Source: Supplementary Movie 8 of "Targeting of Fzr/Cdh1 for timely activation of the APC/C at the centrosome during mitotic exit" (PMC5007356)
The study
The authors work on Fzr (Cdh1), an activator of the APC/C, the ubiquitin ligase that marks cell cycle proteins for destruction. They ask where Fzr sits in Drosophila cells and whether its location matters for its activity on particular proteins, including the kinase Aurora A (AurA).

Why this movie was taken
It is the fzr knock-down condition, to be compared with control neuroblasts. Neuroblasts (neural stem cells) from third-instar larval brains, slightly squashed, are filmed live through division. The wor-Gal4 driver expresses AurA-GFP (green), mCherry-Tubulin (red, microtubules, used to follow mitotic progression) and fzr dsRNA in neuroblasts. The authors measured AurA-GFP at the centrosomes. Single panel; single optical sections by spinning disk confocal, x100 lens, one frame every 30 s. The printed clock (min:s) runs from -03:30 to 20:00; zero is most likely anaphase onset, the reference used in the text. Scale bar 5 µm.

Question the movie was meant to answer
How does the AurA-GFP signal behave over time as a neuroblast with reduced Fzr goes through and leaves mitosis?

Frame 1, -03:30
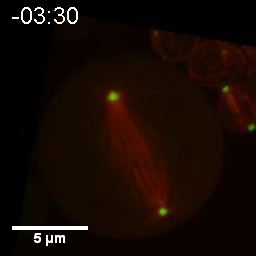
This neuroblast is in metaphase or close to it. mCherry-Tubulin shows a compact bipolar spindle about 8 µm long inside a rounded cell about 12 µm across, and fibres converge on a centrosome at each pole. Chromosomes are unlabelled, so their alignment can only be inferred from the spindle and from the clock, which places anaphase about 3.5 minutes away.

AurA is concentrated at both centrosomes, with only faint AurA-GFP in the cytoplasm. There the kinase normally promotes recruitment of pericentriolar material and microtubule nucleation, and in neuroblasts it also helps set up cortical polarity. One centrosome carries a larger AurA focus. It is probably the apical one, which the self-renewing neuroblast would keep, although focus could contribute in a single optical section. A much smaller neighbouring cell, perhaps a ganglion mother cell, also has a spindle with AurA at both poles.

In other systems, Fzy (Cdc20) activates the APC/C to trigger anaphase, then Fzr takes over during mitotic exit and targets AurA for destruction. With Fzr reduced, this cell has still built a normal-looking spindle, as expected if Fzr acts later. The test is whether centrosomal AurA persists after anaphase, bearing in mind that AurA can also leave centrosomes without being degraded.

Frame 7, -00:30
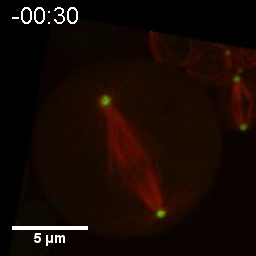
The neuroblast stays in metaphase for these three minutes. Its poles remain about 8.3 µm apart, so the spindle forces are balanced and pole separation has not begun. The microtubules gather into more distinct bundles, probably kinetochore fibres. By -00:30 some bundles from the pole with the larger AurA focus seem to end near mid-spindle, where unlabelled chromosomes would sit, although a shifting optical section could also reveal them.

The spindle rocks by only several degrees, while faint astral microtubules reach toward the cortex. In neuroblasts, cortical Pins–Mud–dynein pulls on such asters to hold the division axis. The small neighbour's spindle turns further, by roughly 25°, also without lengthening much.

Both neuroblast centrosomes keep strong AurA foci, but the larger one loses nearly a fifth of its signal while the smaller holds steady, so they become less unequal. The neighbour's poles dim by a similar share, and in a control neuroblast from the same study the larger focus also fades before anaphase. Bleaching, focus or turnover that does not need Fzr could explain this. It does not yet test Fzr, which is expected to act later, but it sets the pre-anaphase baseline.

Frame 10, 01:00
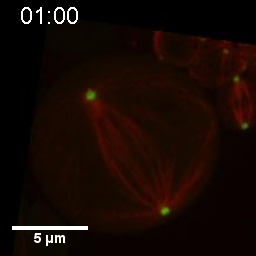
The neuroblast enters anaphase, and its spindle begins to elongate. The poles are about 8.4 µm apart at 00:00, 8.6 at 00:30 and 9.1 at 01:00, supporting zero as anaphase onset. APC/C–Fzy has presumably triggered sister separation, so reduced Fzr has not blocked this step.

The dense spindle opens into separate, bowed bundles, some spanning pole to pole. A short fan from the pole with less AurA may be shortening kinetochore fibres, though unlabelled chromosomes leave that unproven. That pole also sends long astral microtubules along the cortex, probably because falling Cdk1 activity favours microtubule growth. In neuroblasts the apical aster usually dominates, so this weakens my apical assignment of the larger AurA focus; daughter size should decide. No furrow has formed.

Both centrosomes retain strong AurA foci. One minute is probably too early to reveal a defect in Fzr-dependent removal. The small neighbour's spindle does not lengthen.

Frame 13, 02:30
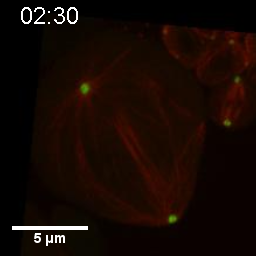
The neuroblast is now in mid-anaphase B, with its poles moving apart steadily, from about 9.1 µm at 01:00 to 9.6, 10.1 and 10.4 µm at 30 s intervals. Sliding of antiparallel microtubules probably drives this, perhaps with cortical pulling on the asters.

The spindle reorganises as it lengthens. Central bundles lose their visible connection to the centrosome with more AurA by 02:30, through release from the pole or movement out of the optical section, while that centrosome gains long astral microtubules. At the other pole, microtubules splay toward the cortex. Some end on the flank beyond mid-spindle, nearer this pole, where the cell outline becomes angular. This may mark the furrow site, but no clear ingression has begun. Such a position would make the daughter with less AurA smaller, reviving my apical assignment of the larger focus.

Both AurA foci remain strong, although the larger is about a quarter below its signal at the start. A control neuroblast from the same study has lost a similar share and is just as bright at this stage, so strong AurA at 02:30 says nothing yet about Fzr. The neighbour's spindle rotates about 20° without lengthening, so it still appears to be pre-anaphase.

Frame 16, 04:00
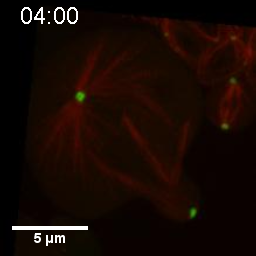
The neuroblast begins cytokinesis, with the furrow displaced toward the pole with less AurA. The flank is only slightly indented at 03:00, but by 03:30 both sides start to curve inward and by 04:00 a small bud protrudes around that centrosome. This is the future ganglion mother cell, so the larger AurA focus belongs to the self-renewing neuroblast, supporting the apical assignment. Actomyosin contraction probably drives the constriction. A control neuroblast from the same study already has a deep furrow at 02:00, so this furrow may be late, though one cell of each cannot show that.

Pole separation slows almost to a stop, from about 10.4 to 10.7 µm, while the spindle axis turns roughly 10°. The neuroblast centrosome builds a broad astral array, as expected of the dominant apical aster. Central microtubule bundles lose clear contact with the bud's centrosome and converge near the neck, where the furrow is probably gathering them.

Both centrosomes keep bright AurA four minutes after anaphase onset. The neuroblast's signal edges up by about a tenth and the bud's drops by nearly a fifth. The control centrosomes are still bright at this time too, so persistence cannot be judged yet. The neighbour's spindle remains about 3 µm long, still apparently pre-anaphase.

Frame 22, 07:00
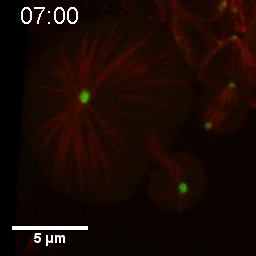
The neuroblast nears the end of cytokinesis, with the furrow resolving two unequal daughters: a self-renewing cell about 11 µm across and a rounded ganglion mother cell of about 3.7 µm. The splayed central microtubules are gathered progressively, forming a narrow midbody-like bundle through the neck by 07:00. Actomyosin constriction probably compacts them; abscission is not shown.

Pole separation peaks near 10.7 µm, then falls from 05:00 to about 8.8 µm, mainly because the small daughter's centrosome moves from the distal cortex toward the cell centre. Loss of cortical pulling or rounding of the daughter could explain this. A strand reaches near that centrosome at 05:00–05:30, so the lost contact noted at 04:00 may have been an optical-section effect. The neuroblast's aster becomes fully radial, with long microtubules filling the cell as in a strong telophase aster.

AurA does more than persist. The neuroblast's centrosome gains about 30% between 04:00 and 07:00, so recruitment probably outpaces loss, though a shift into focus could add to it. The ganglion mother cell's focus dips until 05:30, then recovers. A control neuroblast from the same study also gains a little AurA in telophase, but by 07:00 has just begun to lose it, so the two cells start to part here. The neighbour's spindle turns about 20° without lengthening.

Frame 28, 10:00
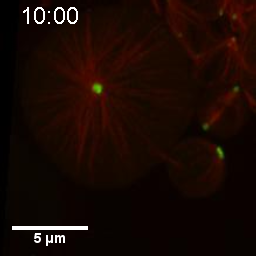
The neuroblast does not yet switch to an interphase-like microtubule array: its radial aster still fills the cell, with more even, finer microtubules, and AurA stays high at its centre. The AurA signal peaks at about 07:30–08:30 and by 10:00 is back near its 07:00 level. In a control neuroblast from the same study, AurA has by 10:00 fallen to about half its telophase level and the aster has largely gone, leaving microtubules along the cortex. This is the difference expected when Fzr is reduced, shown here by one cell of each.

The neuroblast's centrosome moves by somewhat less than 1 µm from the apical side toward the cell centre. Balanced pushing and dynein pulling on a large aster could centre it this way. In the control cell it instead moves close to the cortex.

In the ganglion mother cell, the centrosome does not stay central. By about 08:30 it reaches the cortex on the side facing the mitotic neighbour, roughly a quarter turn from the point opposite the neck, and its AurA flattens into a plaque. The few remaining microtubules curve along the cell edge. A re-forming nucleus may be pressing everything outward, although the lobed shape could reflect separating centrioles. The midbody bundle thins to a faint strand; abscission remains unproven. The neighbour's spindle narrows into a dense rod but stays about 3.2 µm long.

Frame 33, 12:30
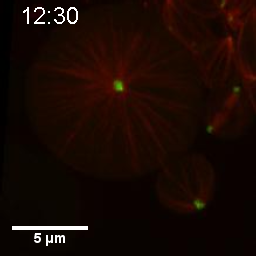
Both daughters keep AurA on their centrosomes 12.5 minutes after anaphase onset, although the spindle is long gone. The neuroblast's focus stays compact and within about a tenth of its metaphase signal. A control neuroblast from the same study has by now kept only about a quarter of its telophase level, so removal is delayed in this cell compared with that one; whether Fzr is the cause needs more cells.

The neuroblast's centrosome continues to centre, its distance from the cell middle falling from about 1.0 to 0.4 µm, while its microtubules radiate more evenly in all directions. This supports balanced pulling or pushing along a large aster.

The ganglion mother cell swings about 15° around the neuroblast, away from the mitotic neighbour. Its centrosome travels much farther, through nearly a quarter turn of cortex, from the side facing that neighbour to the side opposite the neck. The small daughter therefore probably rolls on the faint strand at the neck, or its centrosome slides along the cortex. From 11:30 its AurA plaque becomes a lobed clump, and microtubules fan from it across the cell. Renewed nucleation or a changed optical section could explain this, and it weakens my idea of a nucleus pressing everything outward.

The neighbour's spindle stays near 3.1 µm after 16 minutes, suggesting a long metaphase or a delay of unknown cause.

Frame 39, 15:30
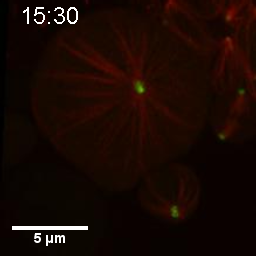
The neuroblast's centrosome passes the cell middle and moves off-centre, toward the side facing the small mitotic neighbour. Its offset grows from about 0.4 to 1.4 µm, mostly from 13:00 to 14:00 and again at 15:30. The aster becomes uneven too, with long, thick microtubule bundles on the far side and few on the near side. Unequal pulling or pushing could move the centrosome, or a nucleus re-forming beside it could displace it; neither is visible.

AurA persists there, but from about 13:30 its focus resolves into a bright spot beside a dimmer part. In other work, the two neuroblast centrosomes separate in interphase and keep pericentriolar material unequally (PMC7433902), so this may be the start of that. The total signal falls by nearly a fifth over this interval. The neighbour's poles, still on a mitotic spindle, dim by about as much, so bleaching or focus could account for it. A control neuroblast at this time keeps only about a sixth of its telophase level.

The ganglion mother cell also keeps AurA, in a lobed cortical cluster, while its microtubule fan varies frame to frame. The neighbour's spindle remains near 3.2 µm, with no anaphase elongation.

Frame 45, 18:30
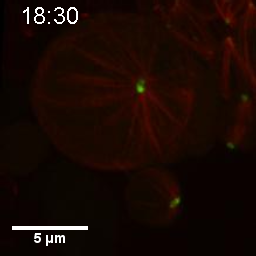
The neuroblast now begins to lay microtubules beneath its cortex: a thin layer follows the cell edge faintly from about 16:30 and clearly by 18:30, strongest on the side away from the mitotic neighbour. A control neuroblast from the same study shows such a layer by about 10:00–11:00, when its aster has collapsed. This cell is probably entering an interphase arrangement, but late and with its central aster still present.

Both daughters hold AurA at their centrosomes, with no clear loss in the neuroblast and about a tenth in its sister. The neuroblast's signal stays divided into a bright spot and a dimmer partner, more distinct by 18:30. That supports separating centrioles with unequal pericentriolar material, though centrioles are unlabelled. Its centrosome remains about 1.5 µm off-centre.

In the ganglion mother cell, AurA forms an elongated, two-lobed cluster, also consistent with paired centrioles. From 16:00 it drifts back from the side opposite the neck toward the neighbour, so its cortical position is not fixed. At 17:30–18:00 microtubules line up across the daughters' contact, perhaps through a lasting bridge, but continuity is unproven.

The neuroblast's outline bulges intermittently beyond its microtubules, probably from blebbing or squash pressure. The neighbour's spindle stays near 3.3 µm after 22 minutes; since Fzr is expected to act after anaphase onset, its reduction does not readily explain this.

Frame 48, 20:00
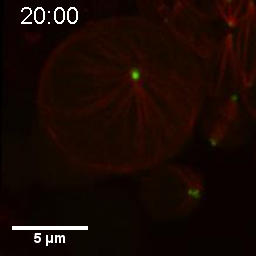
The movie ends with AurA still on the centrosomes of both daughters, 20 minutes after anaphase onset and long after the spindle was dismantled. The neuroblast's focus keeps about three-quarters of its metaphase signal, while a control neuroblast from the same study keeps about a fifth at this time. This persistence fits weakened APC/C–Fzr activity, but the movie measures neither degradation nor AurA activity.

The neuroblast's cortical microtubule layer strengthens into a nearly continuous rim, while its aster thins but still reaches across the cell. The interphase switch is therefore under way yet incomplete. The dimmer AurA partner merges into one compact spot by 20:00. This weakens my case for steadily separating centrioles, unless the pair has simply turned along the viewing axis. The centrosome moves about 1 µm relative to the cell, away from the ganglion mother cell, while long, curved microtubules fill the side it leaves. Unequal forces on this aster probably shift it.

The ganglion mother cell's AurA breaks into several small, dimmer spots at the cortex, with the brightest about a third weaker than at 18:30. Pericentriolar material dispersing or a focus change could explain this.

The neighbour's spindle stays near 3.2 µm. A mid-spindle gap clearest at 19:30 may mark unlabelled chromosomes, consistent with continued metaphase.

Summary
Mitotic exit normally pairs spindle disassembly with destruction of mitotic kinases. In other work, APC/C–Fzy triggers anaphase, then APC/C–Fzr targets proteins such as AurA (PMC10074082). Here, the Fzr-depleted neuroblast holds a bipolar metaphase spindle about 8.3 µm long, with AurA at both centrosomes, until 00:00. Its poles then separate, reaching about 10.7 µm between 04:00 and 05:00. The furrow forms off-centre at about 03:30, and by 07:00 leaves an 11 µm neuroblast joined by a narrow microtubule bundle to a ganglion mother cell of about 3.7 µm. Abscission is not shown.

The neuroblast then keeps a large radial aster to the end. A cortical microtubule layer, which a control cell shows by 10:00–11:00, appears only from about 16:30 and is clear by 18:30. Its centrosome moves inward from the apical side, then off-centre after 13:00. The ganglion mother cell's centrosome reaches the cortex by about 08:30 and shifts along it. Reduced Fzr therefore did not block anaphase or asymmetric division, but this cell changes to interphase microtubules slowly.

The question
AurA-GFP stays at the centrosomes from metaphase to 20:00. The neuroblast's signal dips by about a quarter before 02:30, rises by half to a peak near 08:00, then declines slowly to about three-quarters of its starting value. The ganglion mother cell's falls by about half from its 08:00 peak, leaving about 60% of its starting value. In the control movie, AurA also lasts through telophase, starts to fall at about 06:30, halves by 10:00 and is near a fifth of its metaphase value at 20:00 in both daughters. The difference therefore opens after about 07:00, and AurA removal is clearly slower in this cell. Whether Fzr is the cause needs more cells, since this compares one of each. Continued recruitment could also hold AurA in place, and bleaching and focus limit exact values.

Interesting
The aster outlasts the control's by many minutes and the cortical array is late. I am confident of the difference between these two cells. Undegraded AurA and other pericentriolar proteins might keep nucleating microtubules; a movie of degradation-resistant AurA from the same study also shows a long-lasting aster. Slow loss of Cdk1 activity is another possibility, since both forms of APC/C degrade B-type cyclins during anaphase in flies (PMC6706241). Inhibiting AurA after anaphase, and imaging Cyclin B in knock-down cells, could separate these.

The neuroblast's centrosome leaves the apical side. An active apical centrosome normally stays there through interphase, whereas about a fifth of fzr RNAi neuroblasts lose the attachment, linked to excess Spd2 (PMC10074082). Those detached centrosomes stopped nucleating microtubules, while this one keeps a large aster, so it may be a different state; squashing or cell rotation could contribute. Tracking Spd2 and an apical cortical marker in unsquashed brains would help.

The small neighbour keeps a spindle near 3 µm for all 23.5 minutes. This suggests prolonged metaphase, with moderate confidence, perhaps from checkpoint activity or imaging stress. Its identity and knock-down are uncertain. Chromosome, Cyclin B and checkpoint markers in identified control and knock-down cells could distinguish these.

